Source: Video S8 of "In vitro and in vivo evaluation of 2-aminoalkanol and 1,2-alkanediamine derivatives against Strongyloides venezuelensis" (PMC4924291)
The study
The authors synthesise sphingosine-related aminoalcohols and diamines and test them on infective third-stage larvae (L3) of the nematode Strongyloides venezuelensis in culture, on mouse macrophages for toxicity, and in infected mice.

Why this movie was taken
It is part of the motility record for the larvae, kept alongside a colorimetric viability assay (XTT). About 100 larvae per well, in water in 96-well plates at 28 °C, were given diamine 17 at 1, 10, 35, 70 or 350 µM and examined at 24, 48 and 72 h; this file is the 48 h time point. Larvae were stimulated with natural light for 2 min, then filmed on an inverted light microscope with a digital camera. There is no fluorescent marker. The file opens with a title card ("Diamine 17, In vitro, 48 h") and its last frame is labelled "350 µM Diamine 17". Which other concentrations or controls appear, and in what order, should be read from the labels. Frame interval, playback speed and scale are not given.

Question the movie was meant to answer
Do the larvae move after 48 h with diamine 17, and does their movement differ between any labelled conditions?

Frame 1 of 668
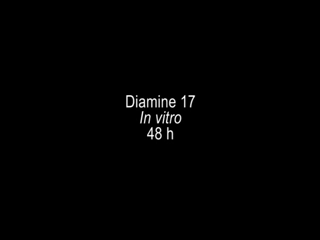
The animals to be filmed are infective third-stage larvae of *Strongyloides venezuelensis*, the skin-penetrating stage of a rodent gut nematode. From other work, these larvae do not feed; they live on stored reserves while searching for a host. They swim and crawl by alternately contracting longitudinal muscles along the dorsal and ventral body wall, under excitatory cholinergic and inhibitory GABA motor neurons. The tough cuticle and pressurised body fluid form a hydrostatic skeleton that turns those contractions into travelling bends. Movement therefore tests nerves, muscle, energy supply and body integrity together.

Diamine 17 is a sphingosine-related amine. It could plausibly disturb membranes or sphingolipid metabolism, but motility alone cannot identify its target. Because healthy larvae can rest motionless, the 2 min of light beforehand should rouse those able to respond, making stillness more informative. Even so, a still larva could be paralysed rather than dead, which is why the XTT measure of metabolic activity matters.

The larvae's state is still unknown: this frame is only the title card, giving the compound, "In vitro" and 48 h, with no animal in view. After two days' exposure, any drug effect should be well under way, but movement and any comparison between doses must come from the labelled footage.

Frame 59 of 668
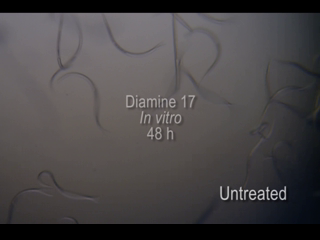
The untreated larvae, the no-drug baseline, hold varied, strongly curved postures after 48 h. One is thrown into a smooth S, which in a living worm requires dorsal muscle to shorten along one stretch of body while ventral muscle shortens along the next. Others form wide C-bends, and at least one folds into a tight loop. This variety fits animals caught at different phases of active bending, with intact cuticle and internal pressure keeping the bends smooth and unkinked. In other work, dead or paralysed nematodes often lie straighter, though not always.

Posture alone is indirect evidence, but the larvae already change shape while the picture fades in: the looped larva opens its free end from an upturned curve to nearly straight while keeping its loop, and the S-shaped one remodels from a hanging curve into an arch. Neighbours change curvature in different ways, so this is bending rather than drift, though no bend has yet been followed along a body. If this activity continues, starvation or two days in water cannot alone explain stillness in treated wells.

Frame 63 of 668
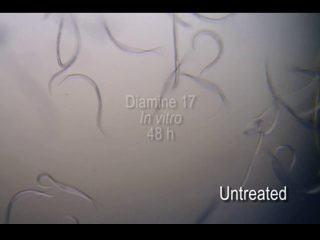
The untreated larvae are actively bending, so their nerves, muscles and energy stores still work after 48 h in water. The larva with the hooked body near the top curls one end further round, while the looped larva at lower left swings its free end down and keeps its loop. Near the tangle beside the label, one body section straightens and a neighbouring larva shows a tight loop. Drift would carry whole bodies along together, whereas these worms change curvature independently, as expected if each shifts contraction between its dorsal and ventral muscles. The S-shaped larva barely changes, so activity differs between animals or phases of the stroke.

Smeared, fan-like ends beside sharply outlined bodies now favour real thrashing over defocus, though frame blending may add to them. The postures change in one step and then hold, probably because camera images are repeated, so this is not evidence of a pause. A full travelling wave has not yet been followed.

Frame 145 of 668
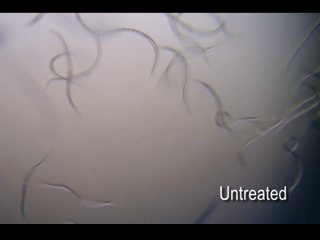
The untreated larvae keep thrashing throughout this interval, so the 48 h baseline is sustained activity rather than a brief twitch. The larva I called S-shaped and nearly unchanged was only between strokes: it curls almost into a ring, then opens into a shallow S. At lower left, the looped larva passes through a hooked, shortened-looking shape, a long arc and a deep C before ending in a gentle S. Such reversals need dorsal and ventral muscles to keep trading contraction and relaxation, with enough stored energy to power them.

One central larva is briefly rod-straight among bending neighbours, so straightness in a single frame cannot show paralysis; a treated larva must stay unchanged over time. Several animals change shape with little net travel, as nematodes often do when flexing in water without a surface to grip. Near the right-hand tangle, a tight coil lasts longer, perhaps from entanglement or a sustained contraction. Crossing bodies still prevent following one complete wave.

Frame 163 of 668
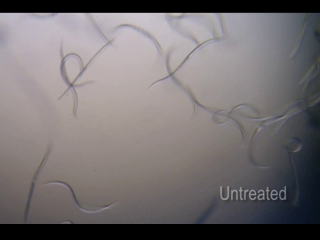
The untreated larvae continue to bend in both directions, which shows repeated motor output rather than a single escape jerk. The lower-left larva gives the clearest example: it goes from a shallow S to an almost closed C, then returns to a deeper S. In the C, muscle on one side dominates along most of the body. Returning to an S requires that contraction to relax while the opposite side shortens along part of the length. The movie timing is too coarse to count strokes.

The tight coil near the label stays closed while the free part of its body swings from curved to nearly straight. That larva is therefore not paralysed, and one region can hold its shape while another moves. Sustained local contraction or snagging could explain the coil. The small loop in the neighbouring chain also persists as the bodies around it rearrange, which fits entanglement. No treated larva has appeared yet, so the drug's effect remains untested.

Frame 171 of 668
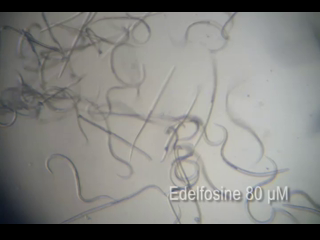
The untreated larvae are still bending when their section ends: the lower-left larva goes from an S, through a nearly straight shape, to a single arch, and the coiled larva bends its free part into a deep C. The control group therefore never slows. No larva in this field has held one whole-body shape from start to finish, and less than a tenth of the larval outline has stayed in place, which sets the standard for judging stillness in treated wells.

The animals now in view are a different set, exposed to 80 µM edelfosine, probably as a reference drug. Edelfosine is an ether-lipid analogue that, in other work, targets lipid rafts and mitochondria in tumour cells, and accumulates in the schistosome body surface, makes its membranes leaky and impairs motility (PMC4193788). In a nematode, such damage could impair muscle, nerve or energy supply, but this scene cannot show which.

Several of these larvae lie rod-straight with crisp outlines, while others hold S-bends, hooks and loops, and many are tangled in a clump. The straight bodies could reflect lost muscle tone, but an active untreated larva also looked straight briefly. Smooth curves suggest the cuticle is not grossly collapsed. With only one view, edelfosine's effect on movement is still unknown.

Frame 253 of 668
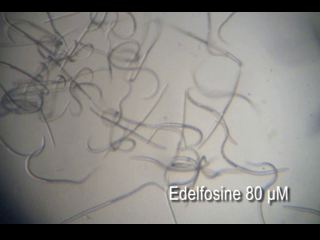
Edelfosine has not stopped this population at 48 h: many larvae still thrash, so their nerves, muscles and energy supply work despite the drug. The lower-left larva opens from a hooked S into a long shallow wave, then rebends into a deep J, and a larva at upper right alternates repeatedly between an arch and a nearly straight shape. In the central tangle, bodies keep forming and opening loops.

Other larvae do not bend. The long body along the lower edge and the S-shaped one above the label keep the same shape throughout, while the central rod shifts yet stays straight, probably pushed by active neighbours. These meet the test I set for paralysis better than a single straight view, but they could also be resting or dead.

The response therefore looks mixed. Larvae may differ in drug uptake through the cuticle or in remaining reserves. About a fifth of the larval outline stays in place here, against less than a tenth in the untreated field, where no larva kept its whole shape, so the still larvae exceed that control. Edelfosine is the likely cause, though one field per condition cannot exclude chance or entanglement.

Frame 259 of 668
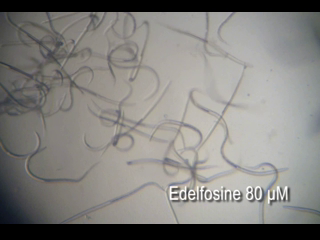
The edelfosine-exposed larvae are still driving bends, but over this short interval the work is unevenly shared. In the knot above the label, several small loops flatten and rearrange, while one larva's blunt free end, projecting out of the knot, goes from a gentle arch to nearly straight. At upper right, the out-of-focus larva opens from a deep C toward a shallow J, so the muscle holding that bend must be relaxing or being opposed by the other side.

Neighbours show why displacement alone is weak evidence: a straight limb running into the knot tilts without bending, probably dragged by the worms it is caught in. The central rod again shifts slightly but stays straight, and the long larva along the lower edge and the S-shaped one above the label hold their shapes. This supports a mixed response, though the interval is too brief to separate rest from paralysis.

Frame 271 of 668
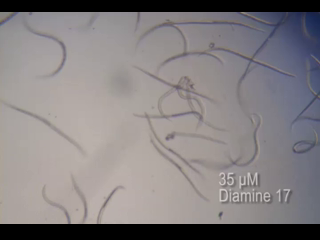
The edelfosine larvae keep bending until their section ends, so this dose leaves many able to drive muscle at 48 h. At upper right, the defocused larva sweeps into a broad arch, and the knot above the label rearranges its loops. At lower left, a larva unhooks its free end while the rest of its body holds its curve, so bending can be local. The larva crossing the S-shaped one above the label lowers its thin free end against its neighbour and turns the tip back up, closing a near-loop between the two bodies. The S-shaped larva itself still does not bend, nor does the long larva at the lower edge, so both remain candidates for paralysis or death.

The first diamine 17 group, at 35 µM, is now in view. Many of these larvae form shallow arcs or are nearly straight, though S-bends, hooks and a tight coil remain. Smooth outlines argue against gross body collapse. Clumps at two body ends could be adhering debris or damaged tissue. Fewer deep bends might mean weaker muscle drive, but a single view cannot show whether any larva moves.

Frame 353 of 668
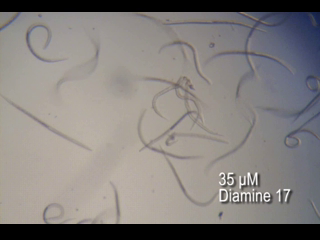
Diamine 17 at 35 µM has not stopped these larvae at 48 h: many still drive strong bends, so nerve, muscle and energy supply remain usable. The larva crossing the central clump repeatedly alternates between straight and arched, and its neighbour above makes a loop and then opens it into an S. My suggestion of weaker muscle drive from the shallow starting postures is therefore not supported in these active animals. Curling is slower at upper left, where a larva progressively tightens from an open hook into a near-ring. That could be a normal slow bend or poorly relaxing muscle.

Other larvae fail to bend. The pale bodies attached to the clump keep almost the same curves while active worms sweep past, as does a long larva near the top edge. The pale bodies' ragged ends might be ruptured tissue or adhering debris, making death plausible but unproven. The left-hand larva straightens early, then stays nearly rod-like. The response is mixed, but stillness has grown: about two-fifths of the larval outline stays in place, against less than a tenth in untreated larvae and a fifth with edelfosine. That fits partial loss of motility, although a single field at each condition leaves room for chance.

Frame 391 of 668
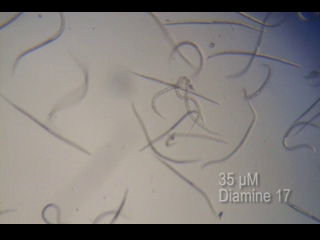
Larvae at 35 µM keep bending through the end of this interval, and they can release contractions as well as make them. The upper-left larva, whose slow curling I thought might reflect poorly relaxing muscle, unrolls from a near-ring through an open hook into a long S. That release and partial reversal of the bend argues against locked contraction. The tight coil at the right edge also opens into a hook, and the larva below the central clump relaxes from a deep U to nearly straight.

Tempo differs sharply between animals. Beside the slow uncurler, one larva thrashes fast enough to smear between less blurred points along its body, reversing its bends repeatedly, although frame blending may exaggerate this. Such vigour implies working neuromuscular control and usable energy reserves.

The pale bodies at the clump, the left-hand rod and the long larva near the top edge still do not bend, so the response remains mixed.

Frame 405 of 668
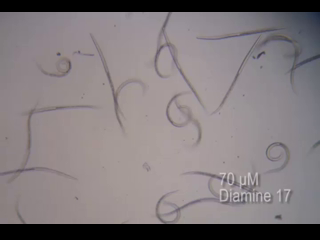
The 35 µM larvae drive bends right up to the end of their section, so this dose still leaves many with working nerve and muscle. The fast thrasher beside the left-hand rod reverses its curve again, the larva right of the clump straightens from a deep hook and then rehooks, and the one below the clump swings from nearly straight to a deep J. The rod and pale bodies stay unbent or fixed in shape.

The larvae now in view are a new set at 70 µM. They include straight rods and several strongly curled animals, two wound into spirals. A spiral needs one side's muscle to dominate along much of the body, so it could be a drug-induced sustained contraction, perhaps from disturbed motor signalling, or just a deep stroke, since coils in earlier groups opened. Smooth outlines argue against gross collapse. Soft, doubled body ends hint at movement, though frame blending could mimic it. Whether the spirals unwind and the rods bend will separate these possibilities.

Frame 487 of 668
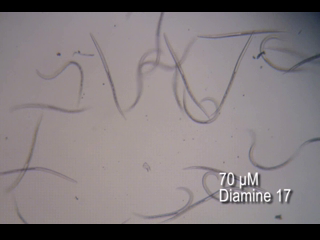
Diamine 17 at 70 µM still leaves many larvae able to bend vigorously at 48 h, with working motor control and usable energy. The spirals are not locked contractions: the one above the label unwinds into an S, rehooks, then spreads into a broad U, while the upper-left one stays coiled much longer before opening into an S. Its slow release might reflect poorly relaxing muscle, but the 35 µM larvae showed similar slow uncurling. Around the central rod, larvae swing quickly through loops, arches and brief straight phases.

The long rods across the upper half behave differently. They stay straight throughout, moving little even as active worms sweep across them, and a gently arched larva at lower left also keeps its shape. Paralysis or death is likely in these animals, though rest is not excluded. Their interiors look grainy, which could mean tissue breakdown, or simply that still bodies show more detail. The response is again mixed: about two-fifths of the larval outline stays in place, far more than in untreated larvae but no more than at 35 µM, so doubling the dose has not visibly enlarged the still group.

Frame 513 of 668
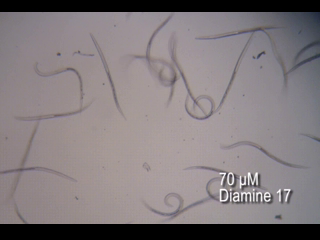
At 70 µM the larvae still generate organised movement, not just twitches. The larva above the label flattens its deep U while an opposite bend appears near one end and shifts toward mid-body, leaving a shallow S. This suggests a travelling wave, with successive muscle segments taking over in order, though only part of a cycle is visible. The larva at mid-left goes quickly from S to arch to U to nearly straight.

Two others curl slowly: one beside the V of rods closes from a U into a ring, and one left of the label tightens a hook into a small spiral. Slow or poorly opposed contraction is possible, but untreated and 35 µM larvae also coiled, so this is not a clear drug effect.

The V's left arm, straight until now, begins to flex gently, either actively or pushed by the worm coiling against it. Stillness through one stretch of film therefore need not mean death. The other rods and the arched lower-left larva still do not bend.

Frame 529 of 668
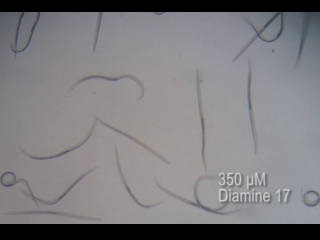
The 70 µM larvae keep bending until their section ends, so this dose still leaves many with usable nerve, muscle and energy supply. The larva that had closed into a ring beside the V of rods opens back into a hook, so its contraction can be released, which weakens the idea of muscle that cannot relax. The larva above the label turns its left end from a slight downward bend to an upward hook, reversing local curvature. The small spiral left of the label stays wound, while several long rods still do not bend.

The animals now in view are a new set at 350 µM, the highest dose tested. They mix straight rods and shallow arcs with an S, hooks and tight rings at two body ends. The rings could be sustained contraction, though most coils followed at lower doses opened. Smooth bodies argue against gross rupture, but posture alone cannot show whether these larvae move.

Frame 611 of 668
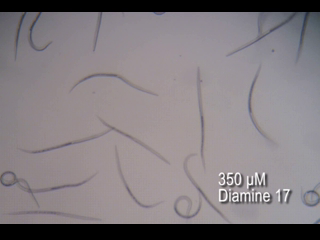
Even at 350 µM, diamine 17 has not abolished movement at 48 h: several larvae still contract and relax muscle on both sides, so their motor control and energy supply work. Left of the V pair's junction, one larva goes from a U to nearly straight, arches, forms an S and straightens again. The larva at right alternates between rod and C, with a local reversal near one end. Beside the label, one larva winds into a spiral and holds it, while its neighbour reverses the curve at its end, then straightens along much of its body. The upper central larva opens gradually from an arch into a shallow wave.

Others do not bend: the vertical rod above the label, the V's right arm, the J-shaped larva and the lower-edge larva. The two small rings also stay closed, and the left one's exposed tail keeps its shape. Locked contraction or death in a coiled posture is plausible there, but unproven. Movement is nevertheless the weakest yet: about three-fifths of the larval outline stays in place, against two-fifths at 35 and 70 µM and less than a tenth untreated, and the parts that do move change less between camera images. That fits partial paralysis and slower bending, although this is one field and equal filming rates are assumed.

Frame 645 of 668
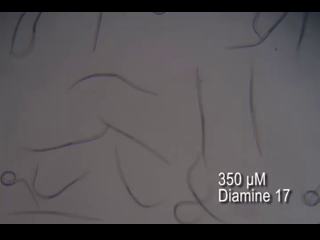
At 350 µM the larvae keep bending until the picture fades, so the highest dose still leaves many with working motor control and usable energy at 48 h. The spiral beside the label is not locked: it loosens into an open hook, so the muscle holding it can relax or be opposed. The right-hand larva straightens from a C, briefly curves its lower end the other way, then lies nearly straight, which needs both muscle sides. At the upper left edge, a hooked larva swings its end to the opposite side, and the larva beside the left ring's tail deepens into a U. The V's left arm mainly hooks near the junction.

The upper central larva, which bent earlier, now holds one shape, so a short pause is not paralysis. The vertical rod, the V's right arm, the J-shaped larva left of the spiral, the lower-edge larva and both small rings remain fixed for longer. Death or paralysis is plausible there, but the film cannot separate those from rest.

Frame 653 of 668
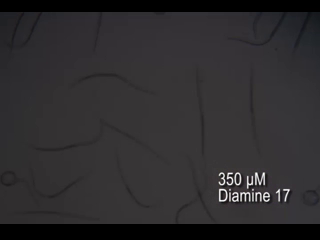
Larvae at 350 µM are still producing bends as the film fades out, so motor control persists in part of this population at 48 h. Beside the label, the former spiral opens its lower hook further and now appears to form a loose S, with its other end arching upward. Its crossing neighbour loses its C-bend and becomes nearly straight. These releases argue further against locked contraction in those two animals. At the upper right edge, a larva lifts its free end and deepens its bend, while the V's left arm hooks more steeply at the junction, so bending remains local as well as whole-body.

The vertical rod, the V's right arm, the J-shaped larva, the lower-edge larva and both rings keep their shapes; their fainter tips reflect the fade, not shrinkage. Movement survives in every labelled group, but it is weakest here, where fixed larvae share the field with active ones; no larva in the untreated field stayed fixed. That points to partial loss of motility, although one field per condition cannot show how many larvae in the well are affected.

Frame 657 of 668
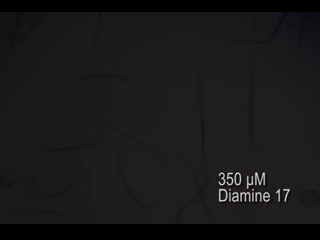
The 350 µM larvae show little new movement that can be trusted here, because the fade erases thin body ends and makes smooth bends look angular. The most convincing change is in the right-hand larva: its lower half swings back from a slight outward tilt, leaving the body in a very shallow arc. That fits the muscle on one side relaxing or being opposed by the other, and continues the alternation seen earlier in this animal. The larva at the upper right edge may also flatten its raised free end, but the fading makes that uncertain.

The vertical rod, the V's right arm and the J-shaped larva keep their shapes, while the rings and the lower-edge larva become too faint to judge. So short an interval says nothing new about whether still larvae are resting, paralysed or dead. The reading of a mixed response at 350 µM is unchanged.

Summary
*S. venezuelensis* L3 larvae move when dorsal and ventral muscles contract alternately against a pressurised body and tough cuticle. Movement therefore needs working nerve, muscle and energy stores. From other work, these larvae do not feed and live on reserves.

Frame intervals are unknown, so times are frame numbers. After the title card (frame 1), untreated larvae reversed bends from the fade-in onward (about 55–170) and none held one whole-body shape, showing that 48 h in water had not exhausted them. With 80 µM edelfosine (about 171–270), many thrashed while a few stayed fixed. Diamine 17 gave a mixed picture with more stillness at 35 µM (271–404), where a slow near-ring uncurled while pale bodies at a clump stayed still. At 70 µM (405–528), spirals opened and one bend shifted along a body, while several long rods hardly bent. At 350 µM (529 to the fade near 657), a spiral released and larvae alternated between rods and arcs, but a vertical rod, a J-shaped larva and two small rings stayed fixed.

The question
Yes, larvae still move after 48 h with diamine 17, at every dose shown: 35 µM (frames 271–404), 70 µM (405–528) and 350 µM (529–653). The movie answers this part clearly.

Movement also differs between the labelled fields. Over equal stretches of film, the share of larval outline that stays in place is about 0.06 untreated, 0.2 with edelfosine, 0.4 at both 35 and 70 µM, and 0.6 at 350 µM. At 350 µM the moving parts also change less from image to image, as slower bending would give if filming rates match. The fit is partial loss of motility, greatest at 350 µM, with no step between 35 and 70 µM. The paper's 24 h and 72 h diamine 17 films agree at the top dose (about 0.7 and 0.9, against 0.1 and 0.3 untreated).

The strength of this is limited. There is one field per condition, the outline share is not a count of larvae, and focus and crowding vary. The untreated and edelfosine clips also appear in the 48 h diamine 18 movie, so they are shared controls, not fresh replicates. Stillness cannot separate rest, paralysis and death. The 1 and 10 µM doses do not appear.

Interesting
First, fixed and vigorous larvae share the same field even at 350 µM. Larvae may differ in drug uptake or remaining reserves, or some may simply be resting, though none rested throughout in the untreated field. I am confident of the mixture but not its cause. Tracking individuals, prodding or warming still ones, then measuring drug or lipid content and viability would separate these.

Second, two small rings at 350 µM stayed closed (529–653), while coils elsewhere opened. They could be locked contractions or larvae that died coiled. Confidence is low, since one control larva also kept a coil for about its last 40 frames. Longer filming, washout, and a muscle relaxant or calcium reporter would test this.

Third, pale bodies at 35 µM have clumped, ragged ends (353). They could be ruptured larvae or empty cuticles, or carry adhering debris. Confidence is low. High-magnification imaging, with a membrane-impermeant dye and a DNA stain, would show whether cells remain and are leaky; counts across doses would show any link to drug.

